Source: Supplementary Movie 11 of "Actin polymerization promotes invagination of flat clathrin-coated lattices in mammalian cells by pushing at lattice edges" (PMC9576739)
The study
The authors use electron microscopy and live fluorescence imaging of cultured mammalian cells to ask what branched actin networks, built by the Arp2/3 complex, and epsin proteins do at clathrin-coated structures on the adherent plasma membrane.

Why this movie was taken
It is part of the epsin knockout experiments. The cells are mouse embryo fibroblasts labelled DKO: they lack epsin2 and epsin3 but still have epsin1 (a floxed gene, not deleted here). They express EGFP-tagged clathrin light chain (white), which marks clathrin-coated structures. Left panel: a cell treated with DMSO (solvent control). Right panel: a different cell treated with 100 µM CK-666, an Arp2/3 complex inhibitor. Both treatments lasted 4 h before imaging. TIRF microscopy, which shows only the membrane next to the glass. Clock in min:sec, 00:00 to 10:00; 201 frames, so about 3 s apart. No scale bar in the frames.

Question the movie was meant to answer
In cells that still have epsin1, does inhibiting the Arp2/3 complex affect the size and the dynamics of clathrin-coated structures, and if so how?

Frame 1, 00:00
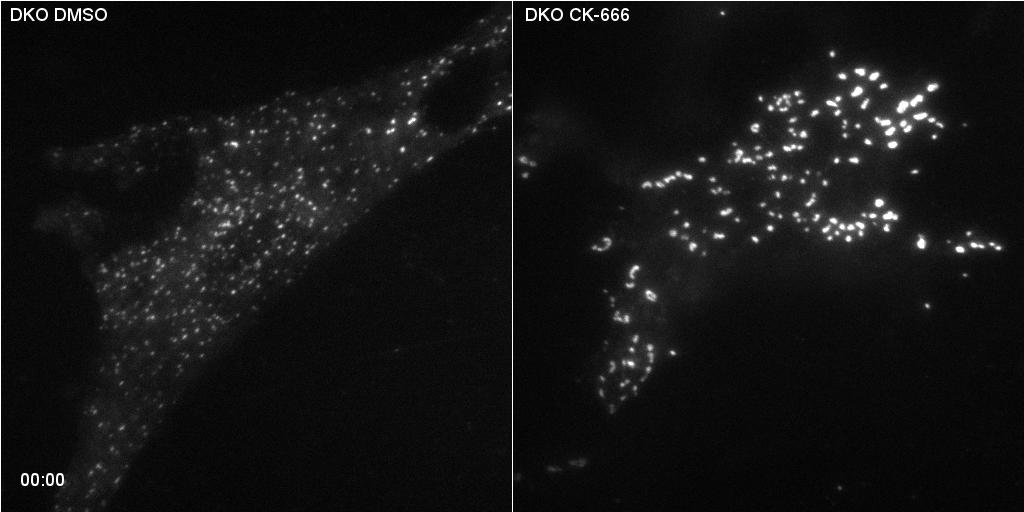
These fibroblasts take up membrane cargo through clathrin-coated structures on the surface gripping the glass. Adaptors recruit clathrin triskelia to the inner face of the membrane, the lattice grows and curves, and dynamin cuts the neck to free a vesicle that soon uncoats. In other work, Arp2/3-built branched actin pushes on the coat to help it bend and pinch off, and epsins link membrane, clathrin and actin. Only epsin1 remains of the three here, so the experiment asks whether coats that still have it depend on branched actin.

After 4 h of treatment, the two cells already differ. The DMSO cell carries hundreds of small, fairly uniform clathrin spots across its adherent membrane, as expected for separate pits at different stages, with only a few brighter patches. The CK-666 cell holds fewer but much larger and brighter structures, many elongated, curved or ring-like and grouped in patches and rows. Its clathrin is probably held in extended lattices or in clusters of coats that failed to separate; TIRF cannot resolve which. These are different cells, so unequal EGFP-clathrin expression could add to the brightness gap, but would not easily explain the shapes. One frame says nothing about turnover; the following minutes should.

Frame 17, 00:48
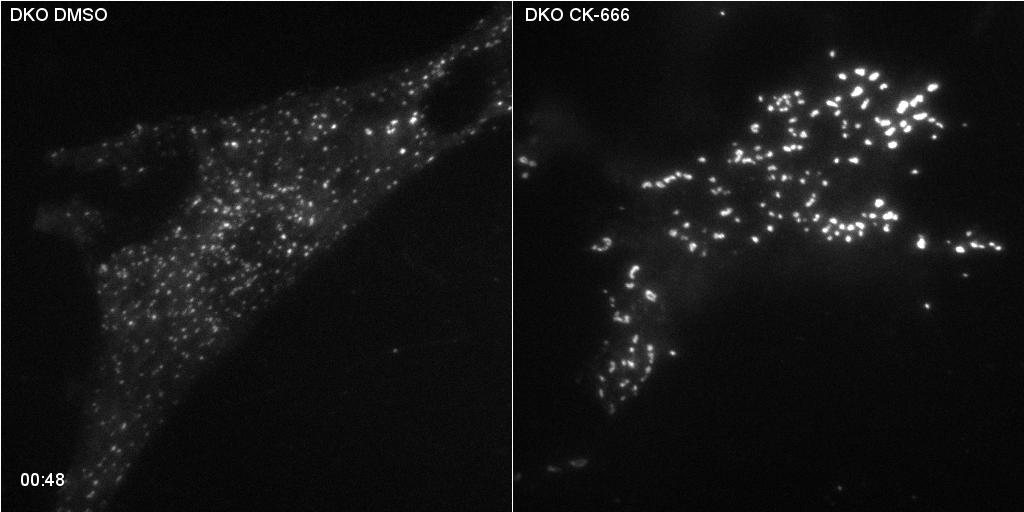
The control cell is turning its clathrin coats over within tens of seconds. In its crowded central region, individual spots brighten, dim or vanish while others appear nearby, yet the overall density holds, so coat assembly and loss are roughly balanced. A disappearing spot could be a vesicle that pinched off and uncoated or a coat that aborted; clathrin alone cannot separate these. The few brighter patches near the gap in the cell's narrow arm stay put, so even this cell keeps some long-lived coats or sites that are reused.

The CK-666 cell shows almost no turnover: its large structures, including the curved and ring-like ones, keep their places and outlines throughout. Without Arp2/3 activity, these coats probably grow but rarely divide or finish budding. Clathrin molecules could still be exchanging within them unseen, and saturated brightness may hide small pits leaving their edges. In other cells, pits often last about a minute, so 48 s is too short to call these structures permanently arrested.

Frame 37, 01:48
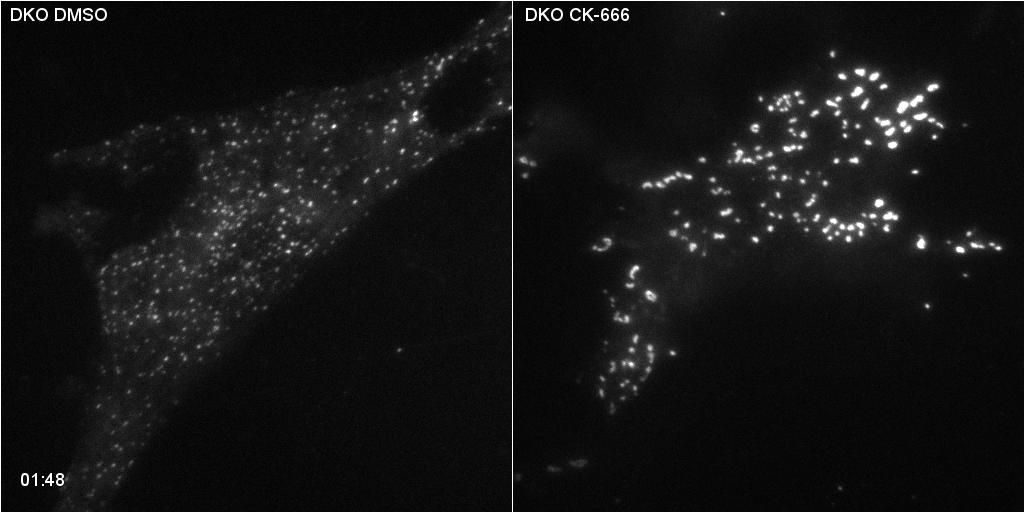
The control cell keeps renewing its coats: within this minute much of the spot pattern in its crowded centre is replaced, while coats remain plentiful across the adherent membrane. Even bright coats change. One at the lower edge near the narrow arm drops by about a quarter between 01:00 and 01:03 as it resolves into two touching spots; one of these fades by about 01:15, and the other holds at roughly two-thirds of the starting brightness to 01:48. Such a partial loss would fit one of two adjoining coats budding and uncoating while its neighbour stays, though clathrin alone cannot prove a vesicle formed. A bright patch farther into the cell body also dims, while the brightest spots beside the gap persist.

The CK-666 cell again keeps nearly every large structure, including the rows and curved coats, in the same place and outline. They have now lasted 1 min 48 s, beyond the roughly one-minute life of many pits in other cells. This strengthens the view that epsin1-containing coats stall without Arp2/3 activity, probably at bending, separation or scission; the movie cannot say which.

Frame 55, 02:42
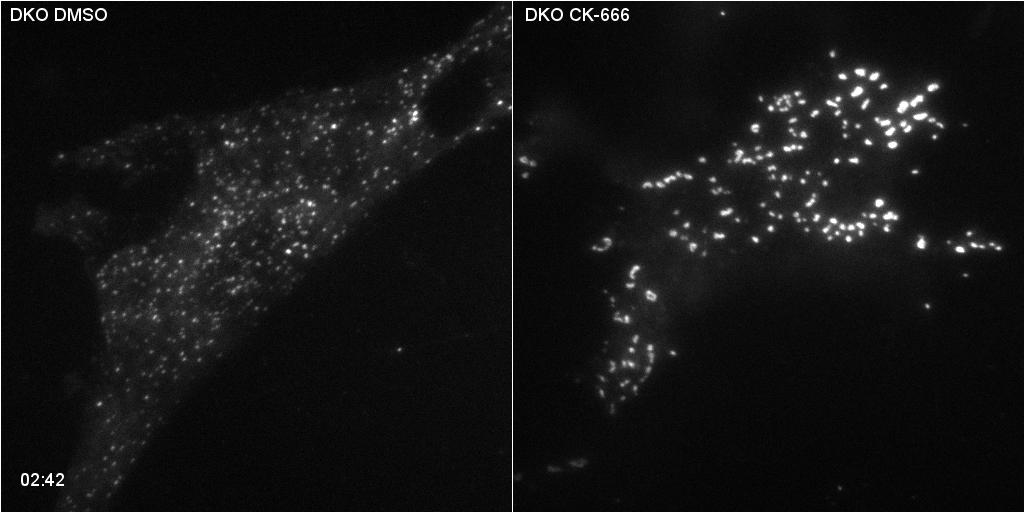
The control cell keeps replacing its clathrin coats at a steady pace. The lower-edge coat near the arm, which kept part of its clathrin until 01:48, now fades completely between about 01:51 and 02:09, and nothing bright takes its place by 02:42. Many smaller spots in the crowded centre also give way to others, without a clear change in overall density, so new assembly still matches loss. Turnover is uneven, though. A bright coat in the upper cell body and the bright pair beside the gap last the whole interval. Farther along the lower edge, one bright, two-lobed site weakens modestly around 02:24 to 02:33, then is a single rounder spot about half as bright again by 02:42, which could be regrowth of the same coat, a second coat adding to it, or two neighbours drawing together. Epsin1 and active Arp2/3 therefore coexist with a mixture of short-lived and lasting coats.

The CK-666 cell's large structures again hold their positions and outlines, now for 2 min 42 s. The difference from control is therefore in how many coats persist, not whether any do.

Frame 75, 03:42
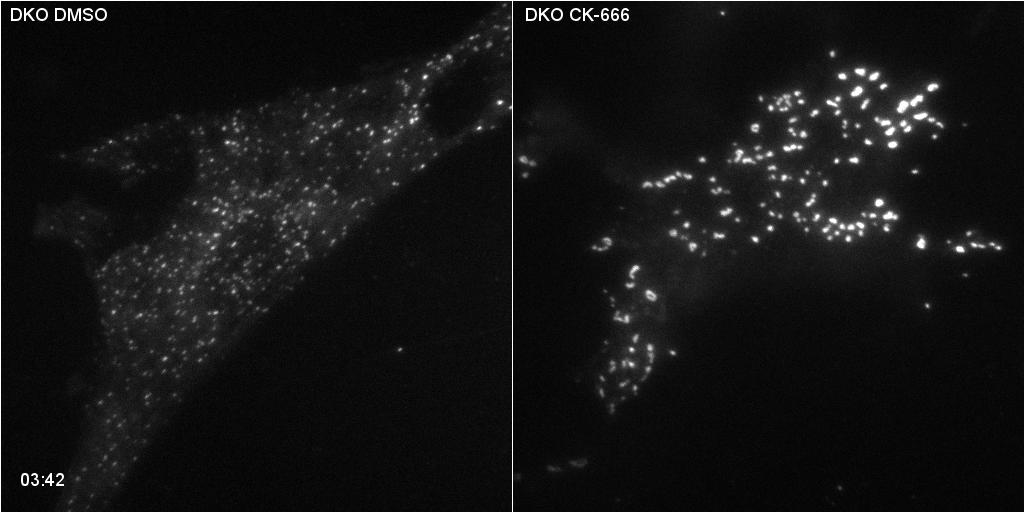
The control cell loses some coats outright while longer-lasting ones give up clathrin in stages. At the lower edge, a bright coat falls by more than half between 02:51 and 02:57, and a second beside it loses about half by 03:03; losses this fast fit budding and uncoating, though abortive coats could look similar. The bright site next to them, the one that rounded up by 02:42, behaves differently: it drops to about two-thirds after 02:54, recovers somewhat around 03:15 to 03:21, then sinks to a dim, irregular remnant by 03:42. That stepwise course suggests several coats sharing one site, or one coat losing and regaining clathrin. The bright coat in the upper cell body stays strong until about 03:30 and is about a third weaker by 03:42, but remains in place. Other coats keep their brightness, so these losses are local rather than bleaching.

The CK-666 cell's large structures still keep their positions and outlines, now for 3 min 42 s. Without Arp2/3 activity, having epsin1 has not given this cell control-like turnover. The clathrin here is probably held in coats that cannot finish, rather than merely slow ones, but slow budding remains possible.

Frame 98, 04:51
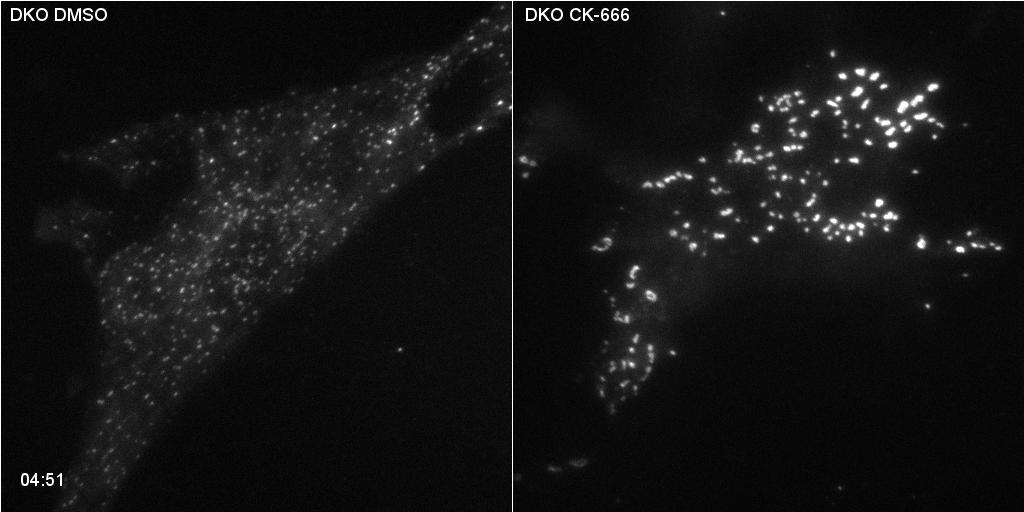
The control cell goes on building and losing clathrin coats in parallel. In its upper body, the brighter of two adjoining coats stays strong until about 03:54 and is gone by 04:24, while its partner remains, so coats that touch can still be lost separately. Nearer the concave edge, a modest spot already present at 03:42 gains clathrin steadily and is among the brightest there by 04:51; another close to it flares around 04:27 and has faded by 04:39. Most of the brighter coats in the crowded centre have also faded or been replaced, yet spots stay plentiful, so assembly still keeps up with loss. Some bright coats beside the gap in the narrow arm persist, which argues against bleaching as the main cause of the fading elsewhere. A slight, cell-wide softening around 04:27 to 04:42 is probably focus, not clathrin loss.

The CK-666 cell's large structures keep their places and nearly all their outlines, now for 4 min 51 s. In other fibroblasts, pits lasted about 64 s and larger coated plaques about 4.5 min on average (PMC2731173), so these structures now outlast even a typical plaque. Beside one curved structure at the cell's margin, a faint new spot has become visible since about 03:54, so some clathrin is probably still assembling. Whole structures are not being consumed, probably because few coats mature and detach, though coats the size of the control's could bud unseen from their saturated edges.

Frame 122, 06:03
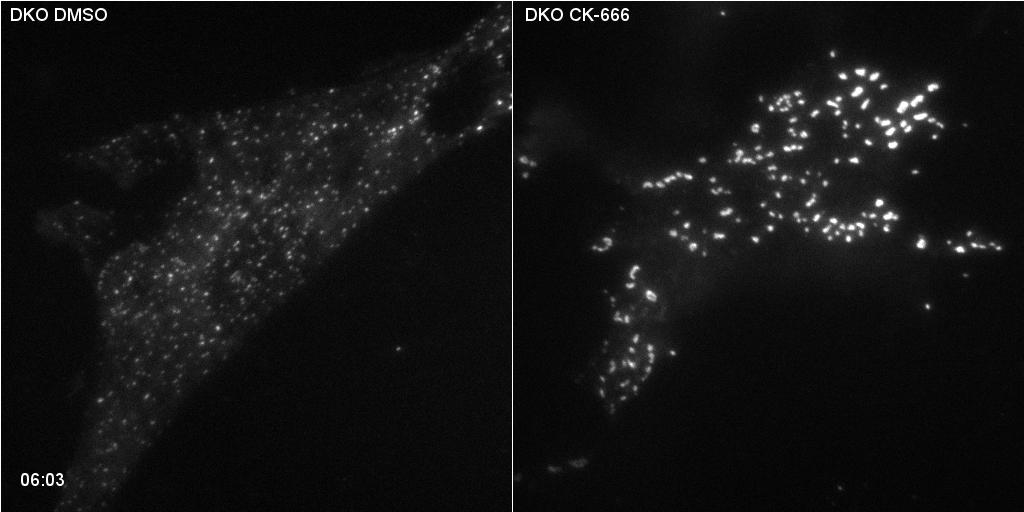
The control cell builds up and loses a prominent clathrin coat within this interval. In the crowded centre, one site no brighter than its neighbours at 05:03 gains clathrin by 05:15, stands out at 05:27 and 05:39, weakens by 05:51 and has nearly rejoined the surrounding level by 06:03. A rise and fall over about a minute fits a pit that grew, budded and uncoated, although an abortive coat or two overlapping neighbours could look the same. Mild fading or defocus across the cell may add to its late loss, but cannot explain its rise. The coat that had been gaining clathrin near the concave edge is still bright, and the surviving partner of the adjoining pair in the upper body is also still there, so lifetimes remain mixed.

The CK-666 cell's large structures stay in place, now for 6 min 3 s, with no comparable cycle of growth and loss. The faint spot beside the curved structure at its margin persists without a drop, assembling far more slowly than a control coat. Blocking Arp2/3 thus probably interrupts the step that lets epsin1-containing coats finish, rather than preventing clathrin assembly.

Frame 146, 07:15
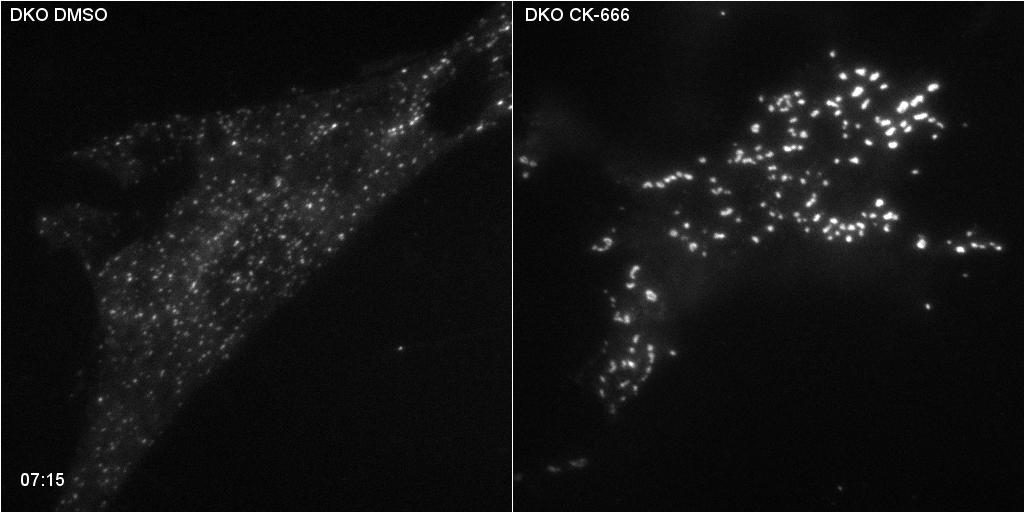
The control cell is still starting and finishing coats side by side, often in steps. A bright coat low in the central region loses about a third of its clathrin by 06:27, holds as a dimmer spot until about 06:54, and is lost into its surroundings by 07:09. Farther toward the arm, a modest central spot gains clathrin by 06:39, stands out by 06:51 and is still bright at 07:15, while a small cluster emerges nearby by 07:03. Two upper-body coats change in opposite directions: the bright one near the concave edge drops by about a third around 06:03 to 06:12 and stays as a modest spot, while its neighbour, long present, gains clathrin to 07:15. Opposite changes so close together are local coat behaviour, not focus. Spots also become more distinct in the cell's side protrusions, through new coats or because that membrane has moved closer to the glass.

The CK-666 cell's large structures hold their arrangement, now for 7 min 15 s. Their slight, general dimming, without changed outlines, fits bleaching or a focus shift better than budding. The faint spot at the margin goes against that dimming and slowly gains clathrin, so assembly continues there. Epsin1 and the existing clathrin still do not restore turnover when Arp2/3 is blocked.

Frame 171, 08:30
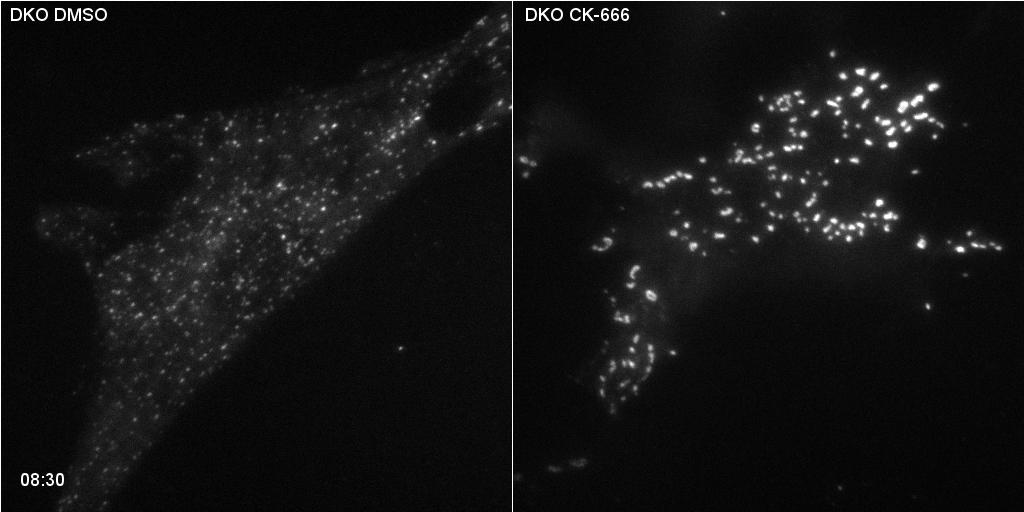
The control cell completes some coats, partly unloads others and keeps building more. The central coat that brightened around 06:39 weakens by 07:27 and no longer stands out by 07:39, completing a rise and fall of about a minute. That fits a pit that budded and uncoated, although an abortive coat would look the same. Toward the lower edge, another coat does this faster: it doubles between 07:24 and 07:48 and is back to a dim spot by 08:00. The long-lasting upper-body coat stays strong until 07:39, then drops by a third to a half by 08:00 and keeps a dimmer spot at its site. Its bright neighbour toward the arm holds steady, so the loss is local rather than a focus shift. By 08:30 one central coat has roughly doubled in brightness since 07:15 and stands out, while the small cluster noted at 07:03 persists as a more compact bright spot.

The CK-666 cell's large structures show no comparable cycle, keeping their positions and outlines for 8 min 30 s, while the faint spot at the margin is still slowly adding clathrin. Since most control coats shed clathrin within minutes, Arp2/3 inhibition probably creates a real stall, or a very long delay, in completing coats despite epsin1.

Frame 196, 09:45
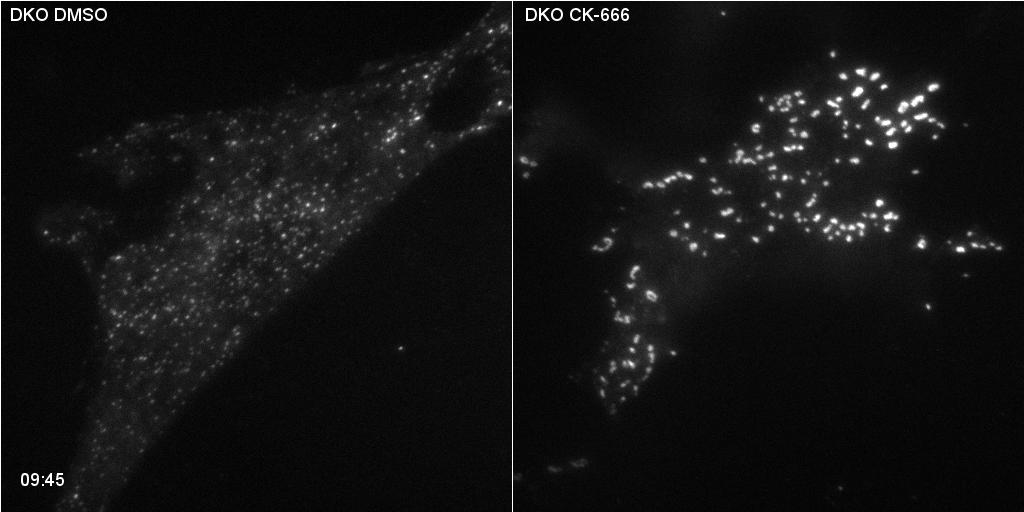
The control cell keeps completing coats quickly beside others that last. Near the lower edge, a coat already growing at 08:30 peaks at about 08:45, has lost more than half its clathrin by 09:09 and is nearly gone by 09:33. It lies where the lower-edge coat followed from 02:24 to 03:42 had been, so this membrane may be a favoured site; successive pits at one hotspot are known in other fibroblasts (PMC2731173), although chance overlap is possible in so dense a field. Closer to the arm, another coat doubles between 08:27 and 08:42 and is back down by 08:57. These rises and falls fit pits that budded and uncoated, but abortive coats could look similar. In the central patch toward the arm, the bright coat that stood out at 08:30 holds steady until about 09:36 and begins to weaken by 09:45, and a neighbour that became prominent by 08:42 still stands out, so fast and slow coats coexist within a small area of membrane.

The CK-666 cell's large structures have now kept their positions and outlines for 9 min 45 s. In these epsin1-containing cells, Arp2/3 inhibition therefore goes with larger and nearly static coats, probably because branched actin is needed late, to separate or bud them. One cell per condition cannot show how general this is.

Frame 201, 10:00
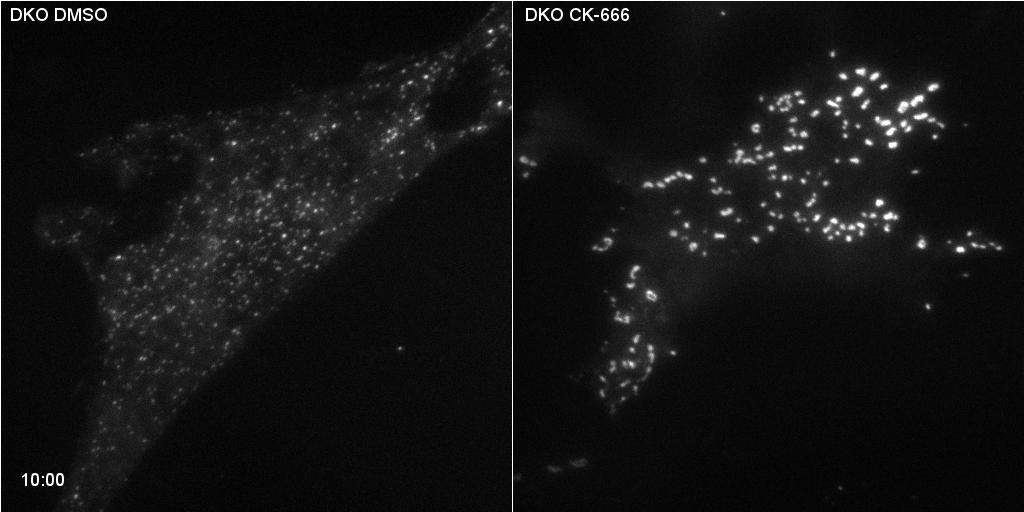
The control cell gives up most of one of its long-lasting coats in these last 15 s. In the central patch toward the arm, the coat that had stood out since 08:30, and whose site had held clathrin since about 06:36, keeps weakening after 09:45, spreads slightly and by 10:00 is about a third as bright as at 09:36. A coat that persisted for over 3 min can therefore still shed its clathrin within about half a minute, probably by budding or disassembly; sideways movement out of the spot could add to the loss. Meanwhile a small spot between the centre and the concave edge stands out more by 09:51 to 09:54, probably a coat gaining clathrin, and other bright coats nearby keep their brightness.

The CK-666 cell's large structures have kept their places and outlines for the full 10 min, while the control cell replaced many of its coats. Only a faint spot at the margin has been clearly added, over several minutes. In these two cells, then, Arp2/3 inhibition goes with larger, nearly static coats even though epsin1 is present. Epsin1 probably cannot replace the force of branched actin in separating or budding coats. The structures were already large at the start, so the movie does not show how they formed, and unseen clathrin exchange or small-scale budding remains possible.

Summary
Fibroblasts take up membrane cargo by assembling clathrin coats that grow, curve, pinch off and uncoat. In other work, branched actin built by Arp2/3 helps coats bend and separate. With epsin1 present and Arp2/3 active, the DMSO cell kept this cycle running. Its coats stayed plentiful for 10 min while individual coats came and went. Some rose and fell within about a minute (05:03 to 06:03; 06:39 to 07:39; about 08:12 to 09:24), as expected for budding and uncoating, although abortive coats could look the same. Others lasted minutes before losing clathrin, such as a central coat present from about 06:36 that lost most of it between 09:36 and 10:00. A few sites, including a bright one in the upper body, dimmed and brightened but held a coat throughout.

The CK-666 cell, after 4 h without normal Arp2/3 activity, already held fewer, larger, often elongated or curved structures at 00:00. They kept their places and nearly all their outlines to 10:00, with only about a tenth less signal. One faint new spot beside a curved structure built up slowly from about 03:54. Coats probably still assemble, very slowly, without branched actin but rarely separate or bud, so clathrin accumulates in them.

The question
Yes, in these two cells. With epsin1 present, Arp2/3 inhibition goes with larger, brighter coats that hardly turn over. The size difference is plain at 00:00. The dynamic difference shows between 00:00 and 10:00: about half of the control's spots, but none of roughly 175 CK-666 structures, lose more than half their clathrin signal. The movie answers the visible effect clearly but the "how" only partly. It does not show the structures forming, separate stalled bending from stalled scission, or exclude unseen clathrin exchange and small budding. Other work offers a precedent: in fibroblasts, depolymerizing actin froze large plaques while small pits kept budding (PMC2731173), and N-WASP acting through Arp2/3 regulated plaques but not pits (PMC5511353). In the companion movie of cells lacking all three epsins, the DMSO cell already holds large, mostly lasting structures, which fits epsin1 supporting turnover here. With one cell per condition and unequal brightness, none of this establishes generality or epsin1's exact contribution.

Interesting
Smaller CK-666 structures, lying among the large ones, also persist from 00:00 to 10:00. Large size alone may therefore not cause the stall, unlike the split between plaques and pits reported elsewhere. Moderately sure, since brightness limits sizing. Washing out CK-666 while tracking coats by size, with a dynamin marker, would test whether small ones resume budding first.

CK-666 coats sit in rows, arcs and patches, leaving wide clathrin-poor areas between them. They may be anchored to adhesions or matrix, as integrin αvβ5 anchors plaques in other cells (PMC6148028), or be daughters that never separated. The pattern is clear; its cause is a guess. Integrin αvβ5 and adhesion markers, plus platinum-replica electron microscopy of the same structures, could distinguish these.

Some control sites regain a bright coat after losing one. One near the lower edge was bright around 02:42, nearly empty at about 07:36 and bright again at 08:45. Retained adaptors or local actin could favour reassembly. Low confidence, because neighbours may move in. Faster imaging of clathrin with AP2 and an Arp2/3 subunit, compared with chance overlap, would test it.

